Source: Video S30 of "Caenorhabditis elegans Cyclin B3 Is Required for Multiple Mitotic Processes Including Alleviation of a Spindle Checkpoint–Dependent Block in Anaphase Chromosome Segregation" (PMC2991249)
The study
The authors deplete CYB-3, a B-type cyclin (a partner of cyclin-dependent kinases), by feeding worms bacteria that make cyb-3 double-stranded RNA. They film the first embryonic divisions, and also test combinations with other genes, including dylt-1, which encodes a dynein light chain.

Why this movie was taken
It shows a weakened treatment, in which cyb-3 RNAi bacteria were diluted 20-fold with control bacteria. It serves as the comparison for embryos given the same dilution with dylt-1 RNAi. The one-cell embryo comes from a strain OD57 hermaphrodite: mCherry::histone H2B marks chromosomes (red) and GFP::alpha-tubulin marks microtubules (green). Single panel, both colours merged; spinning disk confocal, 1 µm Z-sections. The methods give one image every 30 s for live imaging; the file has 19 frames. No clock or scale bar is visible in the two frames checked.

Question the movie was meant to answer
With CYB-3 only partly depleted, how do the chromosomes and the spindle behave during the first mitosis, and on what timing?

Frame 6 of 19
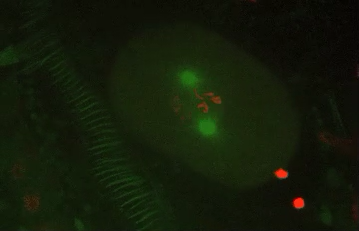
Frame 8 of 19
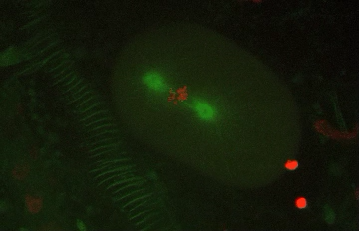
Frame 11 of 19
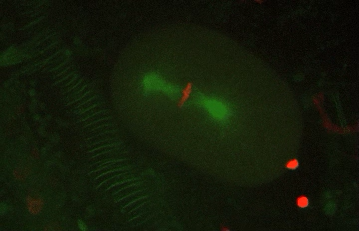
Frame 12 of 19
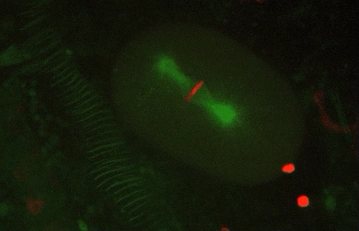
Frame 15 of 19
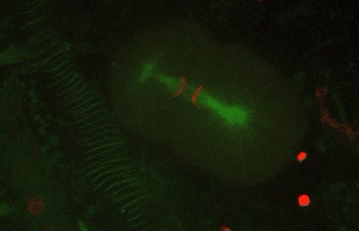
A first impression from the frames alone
The spindle lengthens through metaphase with little visible step at sister separation. Frames: by eye, pole spacing grows in nearly every interval from frame 7 to frame 15, slows modestly around frames 9-12, and speeds up again by frame 13, while H2B still forms one mass. The increments before and after the split are similar. Established knowledge: in this zygote cortical pulling rises around anaphase and elongation usually accelerates as sisters part. Inference: the cortical-force programme may have started on a near-normal cytoplasmic schedule while chromatid separation lagged, so joined sisters sat on a spindle under anaphase-like pulling. This is separate from the late centrosome break-up and is a second sign of uncoupling.

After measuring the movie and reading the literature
Spindle lengthens early, before joined chromosomes separate
In the one worm embryo filmed with weakly depleted cyclin B3, the spindle poles move apart from about a minute after the nucleus opens and are far apart before the sister chromosomes part; the paper already graphs such early pole separation for this treatment, and whether the usual jump at separation is really blunted here cannot be settled from one movie.

What could not be tested comes first. There is one movie of this treatment, in 2D, every 30 s. No depth data, replicate or force-depleted embryo was available, so the cause is open.

In the worm zygote, cortical pulling moves the spindle poles apart while joined sister chromosomes resist (PMC6303103). The first reader saw the spindle lengthen steadily with little change of pace when sisters part.

The early lengthening is real in this embryo (1 of 1). Spacing rose from 49 px at frame 7 to 78 px at frame 13 with chromosomes in one plate, then to 88 px at the split in frame 14 and 105 px at frame 17. All eight steps from 7 to 15 were positive. Just before the split, all three comparison movies were shorter: 50, 55 and 59 px. Both stronger cyb-3 movies also had long spindles with joined sisters.

Other parts fail or stay open. Poles did not speed up by frame 13: that step was the smallest, and the largest came with the split. Mean step went from 3.6 to 6.8 px. With an assumed 4 px error the change is 3.4 +/- 2.5, below the control (9.3) and dylt-1 co-depletion (8.1), but overlapping dylt-1 alone (5.2), whose before-after ratio is the same. The anterior pole blurs just then. A blunted step is therefore not shown.

Nor is a normal schedule. At 60-120 s after nuclear opening this spindle is 57-67 px against 41-59 px in the comparison movies, so lengthening starts early. After 180 s it does approach the published control curve. S8 stays flat for about four minutes, against a clock, but later lengthens again with sisters joined, and S6 creeps, which favours it. Tilt would need 35 degrees to explain frames 9-13 while both poles look sharp at frames 7-9; unlikely, not excluded.

The paper has most of this. Fig 6D plots pole distance for seven diluted embryos: long already at opening, about 18 um by 90 s, flat through anaphase, rescued by dylt-1; the text calls it premature separation. This embryo, probably the one in Fig 6A, disagrees with that average in two ways. It is near control length at opening, which counts against the paper's pre-opening account for this embryo, and it keeps lengthening instead of levelling off. Both depend on my inferred scale. One embryo away from a mean of seven is most simply variation. The observation is partly confirmed, largely published and of modest interest.

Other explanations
(1) Cortical-force programme on a normal NEB clock, uncoupled from the split (the reader's idea). For: from 180 s after NEB spacing (about 17.7 to 22.7 um at my scale) lies near the published control mean; near-control length at NEB; S8 shows a second rise, 75 to 95 px in f39-f46, with sisters joined, and S6 creeps from 62 to about 88 px, so poles can lengthen without a split. Against: at 60-120 s main is 57-67 px against 41-59 px in 3 of 3 comparison movies, so onset is early; S8 holds 75-78 px for about 4 min (f31-f39) when such a programme should have fired. Deciding test (force-depleted embryos, 3D, both alignments) not available. About 0.15.
(2) Tilt entering the plane. For: 2D movie, spindle rotates at f5-f8. Against: f9-f13 alone would need 35 degrees, f7-f13 51 degrees; both poles bright and sharp at f7-f9. Not excluded without Z data. About 0.1 as main cause.
(3) Blurred anterior pole hides a normal step. Concerns only the 'little step' half; overlap with S32 makes it about 0.5 for that half.
(4) Twisted kinetochores weakening resistance (Fig 6C, 5/5 dilute plates, fixed embryos). A mechanism within the best explanation; untested here.

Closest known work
Nearest, opened: PMC2991249 (source): same treatment and measurement, Fig 6D; differs in a plateau where this embryo climbs. That single-embryo mismatch is all that is left as new.
PMC6303103 (passages opened): cortical pulling opposed by bioriented chromosomes; slow control pole separation from 80 s after NEBD; HCP-1/2 or CLS-2 loss parts poles from about 40 s without premature anaphase. Same kind of effect; there sisters co-segregate.
PMC3722485 (passages opened): sep-1(RNAi) embryos attempt segregation without parting sisters and centrosomes move apart; different gene, no spindle-length curve in passages read.
PMC11376571 (passages opened): spindle elongation curves vary between embryos, three archetypes; no cyb-3 passage found.
PMC4171520 (passages opened), PMC3411242, PMC7660922: separase, CYB-3 dosage, cyclin B3 and APC/C; no matching measurement in passages read.
From memory only, not found: a cell-cycle timer for spindle positioning. A lead, not a test.

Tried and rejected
Automatic two-peak tracking of the main movie failed once poles broadened, replaced by seeded centroids at three radii. Embryo segmentation for scale failed. Tracking lapses dropped: S6 f40, f42, f43; S8 f20-f24 unused, f47 on. Rejected: acceleration by f13; equal increments. Not upheld: 'near-normal schedule', since onset is early. Weakened on re-check: 'blunted step', because S32 overlaps. Searches for the timer paper failed.

